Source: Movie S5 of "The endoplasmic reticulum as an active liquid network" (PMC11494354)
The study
The authors combine a physical model of the ER tubule network with confocal time-lapse imaging of the thin periphery of living cultured mammalian cells, and measure the network's geometry and dynamics.

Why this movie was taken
It is an example of the small regions used to measure how often new ER tubules are spawned, meaning that a new tubule branches off an existing one; this rate is an input to the model. It shows a 6.3 × 6.3 µm region of peripheral ER cropped from a confocal time-lapse (Zeiss LSM 880) of a COS7 (monkey kidney) cell expressing the fluorescent ER marker KDEL_mcherry (red). No drug treatment is mentioned. Red lines are ER tubules, which meet at junctions; the dark areas they enclose are called polygons. Single panel, no printed clock or scale bar; 120 pixels span 6.3 µm (about 0.05 µm per pixel). The movie covers 40 s in 200 frames (about 0.2 s per frame, calculated) and plays at 2× real time.

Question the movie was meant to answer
Do new tubules appear in this region over 40 s, and if so, how many, where and when?

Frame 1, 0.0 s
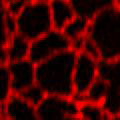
The peripheral ER is one continuous membrane compartment drawn out into tubules that mostly meet at three-way junctions. KDEL_mcherry fills its lumen, so the signal shows where lumen lies; the dark polygons are cytosol. From other work, reticulons and REEPs hold tubules at high curvature and atlastins fuse them into junctions. Motors or growing microtubule tips pull out new tubules, while membrane tension shortens existing ones, slides junctions and closes small polygons. A lasting network therefore needs new tubules to offset that loss. This movie asks how often an existing tubule spawns a branch here within 40 s.

At the start the network is already well connected. Tubules enclose a central polygon about 2 µm across and several others of 1 µm or more, which are open space a new tubule could cross. Above and to the right of that polygon, tubules crowd together around gaps only a few hundred nanometres wide, close to the resolution limit, so some apparent junctions could be tubules merely passing close. The broad, bright stretch below is probably a small sheet-like patch or merged tubules. Some tubules are faint or seem interrupted, perhaps thin or slightly out of focus. No tubule can be called newly spawned yet; that requires seeing it emerge.

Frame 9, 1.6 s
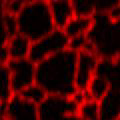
The tubules are jostling and sliding along one another much faster than the network is being rebuilt. The walls of the central polygon keep their connections, and no branch crosses it. Most of the change is in the crowded area at its lower right. There the broad bright stretch thins and separates into strands around small gaps, which favours closely packed tubules over the sheet I suggested earlier. Next to it, the narrow polygon is squeezed as its far wall bows inward, while the outer side of the neighbouring loop becomes clearer. That side was already faintly present, so it is probably an existing tubule moving or coming into focus.

The best candidate for new growth is in the upper right. By 1.4–1.6 s a bright-ended hook extends from the corner tubule toward the large open polygon, and a link appears between two nearby tubules. Both could be displaced older tubules, so neither counts as a spawning event unless it persists.

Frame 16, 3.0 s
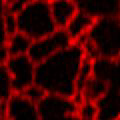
The crowded part of the network beside the central polygon is rearranging, but no tubule has clearly been spawned. The upper end of the central polygon's right wall swings outward by about 0.3 µm, pressing the narrow polygon next to it into a slit. Above it, one small polygon shrinks almost to the resolution limit as its sides draw together into a straight, bright diagonal. This fits tension sliding junctions and shortening tubules, although cytoskeletal pulling or crowding could do the same. The added signal along the diagonal probably comes from overlapping or merging tubules.

Of the two candidates, the hook does not persist as a free branch: it pulls back into a junction on a tubule that was already faintly visible along the top of the open polygon. The link recurs and becomes the diagonal, but no growing tip was seen, so it may be an older tubule. A curved spur from the left-hand tubule, near 2.0 s, is gone by 2.4 s and does not count either. The large polygons remain uncrossed.

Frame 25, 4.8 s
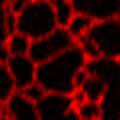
The crowded side of the network is losing area by tubules drawing together, and still no spawning event is clear. The slit beside the central polygon, about 2 µm long at 3.0 s, shortens to an oval gap about 0.8 µm long by 4.4 s. Its two walls meet above and below, bringing the signal together into bright junction regions. This looks like zippering: junctions sliding toward each other would shorten total tubule length, as tension favours, though closely apposed, unfused tubules would look the same here.

Higher up, a short link now closes the top of the small polygon above the diagonal. It was faintly present at 3.0 s and flickers before becoming clear, so it is probably an older tubule. The tubule running from it along the top of the open polygon is now plain, supporting that earlier reading. At lower right, the hooked tubule straightens and its end looks free, but it was there before. The large polygons remain uncrossed.

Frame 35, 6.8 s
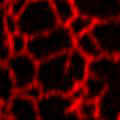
The network now makes its first convincing new tubule: a branch emerges from the upper wall of the central polygon, near its right end, and grows into open cytosol. That wall was smooth through 5.8 s; a small bump at 6.2 s lengthens to about 0.6 µm by 6.4 s and 1.2 µm by 6.8 s. The base stays attached and the tip is free, still nearly 1 µm short of the opposite wall. Continuous extension from a previously bare site makes an older tubule drifting into focus unlikely. Growth at roughly 1.5 µm/s is much faster than microtubule tips usually polymerise, so a motor sliding the membrane along an existing microtubule is the likelier cause, though neither is labelled.

Meanwhile the oval gap beside this polygon closes by about 6.2 s, leaving a single straighter wall above a bright junction, which supports zippering. A short bright stub there fades by 6.8 s and does not count.

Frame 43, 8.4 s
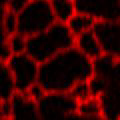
The network withdraws its new tubule before it can connect. The branch has already shortened to about 0.9 µm by 7.0 s, pauses there at 7.2 s, then falls to about 0.5 µm at 7.4 s and a small bump at 7.6 s, and is absorbed into the upper wall by 7.8 s. It shortens from the tip, with no contact seen on the opposite wall, so this is probably loss of the pulling force followed by tension-driven recoil; fading out of focus would not so readily give this ordered shortening. The puller could also be another organelle: elsewhere, an ER tubule drawn out by a moving endosome retracts once the endosome lets go (PMC8472773). It remains an observed emergence, but one that added no junction or lasting polygon division.

At lower right, the hooked tubule briefly arcs back to the central polygon's right wall at 7.0–7.4 s, then fades and shortens to a stump by 8.4 s. It existed before, so it is not a new branch, and whether it fused is unclear. Beside it, the bright junction opens into strands around a small gap, so some of what I read as zippering may have been unfused apposition.

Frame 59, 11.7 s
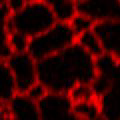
The network spawns no clear new branch here, and one of its existing connections weakens. The central polygon's upper wall straightens by 9.0 s, as expected of a tubule under tension. Its far end, at the polygon's upper left corner, then flickers: it looks almost detached at 10.9–11.1 s, is filled again at 11.3 s, and dims once more at 11.5 s. Meanwhile the left wall relaxes from a bend at that junction into a smoother line, which suggests that the upper wall is pulling less on it. Because the gap never falls to the darkness of open cytosol and can refill within 0.2 s, brief narrowing of the lumen or defocus is likelier than a true break, though partial detachment cannot be excluded.

At lower right, the small loop stays open through repeated jostling, further weakening my zippering reading there. A bright stub about 0.3 µm long juts from its corner into the central polygon at 11.7 s, but similar bumps have come and gone, so it remains only a candidate. The faint arc outside the right wall recurs and is probably the older hooked tubule.

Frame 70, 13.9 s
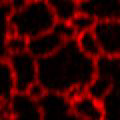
The network spawns no clear new tubule here; it restores the connection that had weakened. The central polygon's upper wall is continuous with the left wall again by 12.1–12.5 s, so its lumen had probably narrowed or left focus briefly. By 13.9 s it sags into the polygon instead of running straight, suggesting lower tension or a sideways pull. At its right end, the bright hub loosens between 13.5 and 13.9 s: a small gap appears beside it, a dim lobe spreads from it into the elongated polygon above the central one, and the neighbouring narrow polygon rounds out, as junctions shift or overlapping tubules separate.

At lower right, the stub from 11.7 s does not count. By 12.1 s it lies within the outer wall of the small loop, which keeps opening and closing. The right wall's dim lower end becomes continuous by 13.5 s. Outside it, the older hooked tubule becomes clearer as a free-looking oblique spur, probably the same tubule moving or re-extending. The count stays at one transient emergence.

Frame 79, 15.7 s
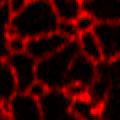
The network spawns a second new tubule, from the upper right side of the central polygon, where that wall is shared with the narrow polygon. A short spur shows at 14.3 s and a branch of about 0.8 µm at 14.5 s; it slips back to about 0.5 µm at 14.7 s, then lengthens again to about 1.3 µm at 15.3 s and 1.5 µm by 15.5 s. The parent wall is dim at times but is visible beside the branch at 14.5, 15.1 and 15.7 s, so this is added tubule, not a wall that came loose.

Fast extension with a slip again suits motor pulling better than microtubule polymerisation. It starts near the first emergence and heads the same way, so both may have followed the same microtubule track, though that is a guess. The tip is still roughly 0.6 µm from the lower wall.

Above, the elongated polygon gains a link across its upper right end. That gap, nearly 1 µm wide, was as dark as cytosol until 13.5 s; signal spreads from the hub and from the opposite wall by 14.1 s and bridges it by about 14.9 s, cutting off a small polygon. No single growing tip can be followed, and a tubule peeling out of the crowded hub could do the same, so I call it a probable new tubule. The count is two clear emergences plus this probable one.

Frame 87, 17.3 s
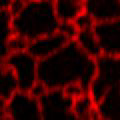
The network withdraws its second clear new tubule too. The branch spans about 1.7 µm at 15.9 s, with its faint tip only 0.2–0.3 µm from the lower wall, but shortens to about 1.2 µm at 16.1 s, 0.8 µm at 16.3 s and 0.5 µm at 16.5 s, and is gone by 16.7 s. As it shortens it becomes brighter, swollen at its end and then kinked, as if membrane and lumen were drawn back toward the base. As with the first branch, loss of the pulling force or of a brief tip contact, then tension-driven recoil, is the likely cause. No stable contact is seen, so both clear emergences so far were transient. The probable link at the end of the elongated polygon, by contrast, persists and keeps its small polygon closed off.

At lower right, the central polygon's right wall fades at its lower end at 16.3–16.5 s, then by 17.3 s runs as one continuous tubule to the bright hub below, beside the small loop. The crowded strands have probably slid and separated there; no growing tip is seen, so this is not spawning. The older spur persists, now meeting that hub.

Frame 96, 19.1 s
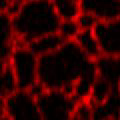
The network spawns no clear new branch here; it closes one small polygon and pulls apart and regathers its crowded lower right. At the left, the small polygon beside the elongated one, nearly 0.5 µm² at the start, has been shrinking and collapses to a slit and then a bright junction region by 18.3–18.9 s, as tension-driven junction sliding would do.

At lower right, the lower part of the central polygon's right wall thins to a thread by 17.9–18.1 s, while its lower stump joins the strands beside the small loop in one broad bright patch. That patch tightens into a compact hub by 19.1 s, with the wall reappearing as a beaded, incomplete strand. Crowding of unfused tubules would look like sliding here. A narrowed lumen is likelier than a true break, given the thread and this wall's earlier fading.

The loop's inner side now juts about 0.3 µm into the central polygon. It stays from 17.9 s but hardly lengthens, so it is probably an old wall freed at one end. The older spur separates from the hub and arcs outward. At upper right, the tubule that seemed to end short of the right wall's upper junction is joined there from 17.7 s, probably an existing link. The count stays at two clear, transient emergences and one probable new link.

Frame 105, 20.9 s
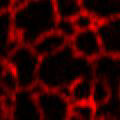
The network enlarges an existing polygon rather than spawning a tubule. The narrow polygon at the upper right of the central one opens from a slanted slit into a rounded space about 1 µm across, mostly between 19.3 and 20.1 s. Its shared wall bows roughly 0.4 µm into the central polygon and keeps a bright corner there through 20.9 s. Tension alone should straighten a wall between fixed junctions, so the bend probably reflects a sideways pull, a sliding junction or cytosolic crowding. It lies near the second emergence, but no free tip leaves it.

At lower right, the arm jutting into the central polygon looks detached at 20.3–20.5 s, then curves back to the lower wall by 20.9 s. Its tip barely advances, which supports an old wall freed at one end. The compact hub spreads into a bright bar above a small opening, as expected if crowded tubules separate, and the right wall again runs thin and straight into it. The count stays at two transient emergences.

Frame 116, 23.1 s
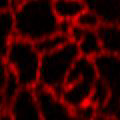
The network spawns a third clear new tubule, the first to cross the central polygon and stay. It leaves the bright corner of the bowed shared wall, reaching about 0.6 µm by 21.1 s, 0.9 µm by 21.3 s and 1.3 µm by 21.5 s, and meets the base of the arm jutting from lower right at 21.7–22.1 s. The bend noted at 20.9 s was therefore probably the site already being pulled. Growth near 2 µm/s again suits motor pulling along a microtubule.

Unlike the first two branches, this one does not recoil: it remains continuous through 23.1 s, splitting the polygon in two. Lasting contact suggests fusion, probably by atlastin, although a lumenal marker cannot exclude tight docking. The short link from its base to the junction at right dims from 21.1 s and stays faint in places through 22.5 s, but it never darkens to the level of cytosol and brightens by 23.1 s. The branch also outgrows that link. Added tubule is therefore likelier than an old wall that swung away.

Above, the rounded polygon narrows as its walls shift, and its upper wall fades and returns, so that is not spawning. The count is three clear emergences, one apparently connected, plus the probable link.

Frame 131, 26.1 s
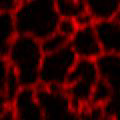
The network keeps its third new tubule and spawns no clear fourth. The branch still spans the central polygon about 4 s after contact, whereas the first two recoiled within about 1 s. That strengthens the case for fusion, although its lower half is dim at 26.1 s. The arm at its base keeps its free end without advancing, so it does not count.

Above, the network simplifies: the tiny gap beside the rounded polygon closes by 23.7 s as its two walls gather into one bright strand, and that polygon widens to about 1 µm. The elongated polygon also narrows, its two long walls now about 0.6 µm apart instead of about 0.9 µm. Tension drawing junctions together would do this, though close apposition would look alike. The rounded polygon's left wall turns beaded at 26.1 s, probably a brief narrowing of the lumen. The oblique tubule appearing at upper right by 23.7 s enters from the edge, so it is probably an older one shifting.

At lower right, the compact hub loosens into strands around small gaps, and the older spur now arches from the right wall toward them, nearly enclosing a small polygon. The count stays at three clear emergences.

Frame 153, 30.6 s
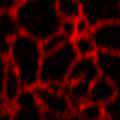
The network closes down its rounded upper right polygon while keeping its third new tubule, and no clear fourth is spawned. The right wall of that polygon leans inward by 27.5 s, and its upper end seems to shift from the upper right junction toward the central bright strand. By 29.7 s it forms a closed arch, and the polygon falls from over 1 µm tall to about 0.5 µm by 30.6 s. This fits tension sliding junctions and shortening tubules. The outer tubule is left with a bright, free-looking end at 29.1–29.7 s, then hooks down and seems to rejoin by 30.6 s; because it existed before, this is reconnection, not spawning.

The third branch is continuous again and straighter, about 9 s after contact, so its dim stretch at 26.1 s was temporary and fusion is more convincing. At lower right, the older spur bows outward around a growing polygon of about 1 µm, while crowded strands loosen again. Below the central polygon, a tubule shifts in from the edge of the region at 29–30.6 s and borders the polygon there; no tip emerges from a wall, so it does not count. The count stays at three.

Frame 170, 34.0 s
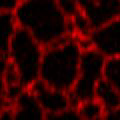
The network rearranges existing junctions, and no clear fourth tubule is spawned. The main change is at the foot of the third branch. From about 31 s its junction slides along the old free-ended arm, from the arm's base toward its end, and reaches that end by about 33.2–33.6 s. The arm's end barely moves meanwhile, so the arm is not retracting: its shaft becomes the lower part of the branch, which now curves smoothly as one side of a rounded central polygon. Merging two tubules into one while moving their junction shortens total tubule length, as tension favours. It is also what a fused foot should do, about 12 s after contact, though close apposition would look alike.

At right, the crowded junction where the right wall met a side tubule resolves between 31.2 and 31.8 s: the wall and side tubule move outward together, leaving a short connecting tubule that reaches about 0.7 µm by 34.0 s. It spans two junctions throughout and shows no free tip, so it is probably a junction splitting under pull, not spawning.

The shrinking upper right polygon stays about 0.5 µm tall through 32.2 s, then collapses to a slit by 34.0 s. Its right wall dims near 33.4 s, so either junction sliding or detachment of that side could contribute. The count stays at three.

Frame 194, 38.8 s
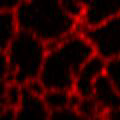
The network finishes closing its upper right polygon and carries the third new tubule's upper attachment outward with it. The remaining gap narrows between 34.8 and 35.6 s, and by 36.4 s its sides have gathered into a bright junction. By 37.2 s one thick strand runs to that junction, about 0.7 µm outward from the branch's earlier attachment. This favours zippering and junction sliding over detachment, although parallel unfused tubules could look the same. The third branch survives, about 17 s after contact, so its junction can evidently be remodelled without losing the tubule.

At upper right, the older oblique tubule separates, shows a bright free-looking end at 36.4–37.2 s, then nearly rejoins by 38.8 s; this is reconnection, not spawning. Below, crowded tubules separate around small polygons.

At 38.6 s a spur of about 0.5 µm splits from the third branch's lower part and reaches about 0.7 µm into the central polygon by 38.8 s. It was absent at 38.4 s, when the branch was a single strand, but could be a displaced strand from the crowded base, so it is only a candidate. The count stays at three.

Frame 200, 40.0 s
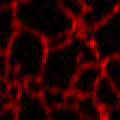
The network ends by re-anchoring its third new tubule and, probably, sending out a fourth. The spur from 38.6 s persists through 40.0 s; its tip climbs fast to about 1.2 µm from its base by 39.0 s and 1.4 µm by 39.6 s. The third branch is visible beside it at 39.0–39.2 s, so the spur is not simply that branch displaced. The old free-ended arm had already merged into the branch, so it is an unlikely source, but the crowded base could still hide another older tubule. The spur grows the opposite way from the first three branches, so if motors pull it, a different motor or track may be involved.

The third branch's lower half then dims by 39.4–39.6 s, leaving a bright-ended upper portion that joins the spur by 39.8 s. At 40.0 s this connection runs to the short link on the right, with a free tip left above it. Junction sliding, or detachment followed by reconnection, could explain this.

The elongated polygon's two long walls, over 1 µm apart at first, end about 0.4 µm apart yet stay distinct, showing that close apposition need not mean merging. Over 40 s I count three clear emergences, near 6, 14 and 21 s, two withdrawn within about 2–3 s and one connected for roughly 17 s before this remodelling, plus two probable ones: the lasting link near 14 s and this late spur.

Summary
The peripheral ER is a continuous, lumen-filled tubule network. Tension shortens tubules and slides junctions, so it loses small polygons unless new tubules replace them. Here both sides of that balance appear. Existing tubules jostled throughout, while small polygons closed as their walls drew together: one beside the central polygon by about 6 s, one at the left by about 18–19 s, and an upper right one between 27 and 36 s. The elongated polygon above the central one narrowed from over 1 µm to about 0.4 µm without its walls merging.

Three tubules clearly emerged into the central polygon. The first grew at 6.2–6.8 s and was gone by 7.8 s. The second grew from about 14.3 to 15.9 s and was gone by 16.7 s. The third grew from about 21 s, met the far side at about 22 s and stayed for roughly 17 s while both its junctions slid, the lower one along an old free-ended tubule at 31–33.6 s. It was remodelled near 39.5 s, just after a probable new spur appeared at 38.6 s. A lasting link also bridged the end of the elongated polygon near 14–15 s. Growth at roughly 1.5–2 µm/s suits motor pulling, and withdrawal suits tension-driven recoil, but neither microtubules nor forces were imaged.

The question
Yes, new tubules appear: I count three clear emergences and two probable. The clear ones entered the central polygon: from its upper wall (6.2–6.8 s), its upper right wall (14.3–15.9 s) and a bright corner of the bowed right wall (about 21.0–21.7 s). The probable ones are the link between the hub and the elongated polygon's upper wall (13.9–14.9 s), whose growing tip could not be followed, and the spur from the lower part of the third branch (38.6–40.0 s). Of the clear three, only the third connected.

The movie answers whether, where and when clearly for the first three, but the total only partly. Crowded tubules and brief dimming could hide or mimic events. With about 50 µm of tubule in view for 40 s, three to five events is roughly 0.0015–0.0025 per µm of tubule per second. That lies between the two spawning rates used in the paper's example simulations (0.0005 and 0.005), but the events are too few for a precise rate.

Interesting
First, two of the three clear branches withdrew within about a second of their greatest length, the second with its tip only 0.2–0.3 µm from the far wall. Spawning rate may therefore overstate the supply of lasting tubules, and capture at the far wall may be limiting. I am confident of the withdrawals, less so of the cause; tubules pulled by a moving endosome also retract when released (PMC8472773). Reducing atlastin and scoring success per emergence, with endosomes labelled, would test it.

Second, all the clear emergences began within about 0.6 µm of each other and grew in nearly the same direction. They could share a microtubule track, or this large space may simply make branches easier to see. Confidence is low; imaging labelled microtubules alongside the ER, with and without nocodazole, would help.

Third, several walls dimmed and recovered, including the upper left connection near 11 s, which refilled and dimmed again within 0.2 s steps, and the third branch near 26 s. The lumen may narrow transiently, but focus drift is equally plausible. Confidence is low to moderate; imaging a membrane marker with the lumenal one in fast z-stacks would separate narrowing from breakage and defocus.

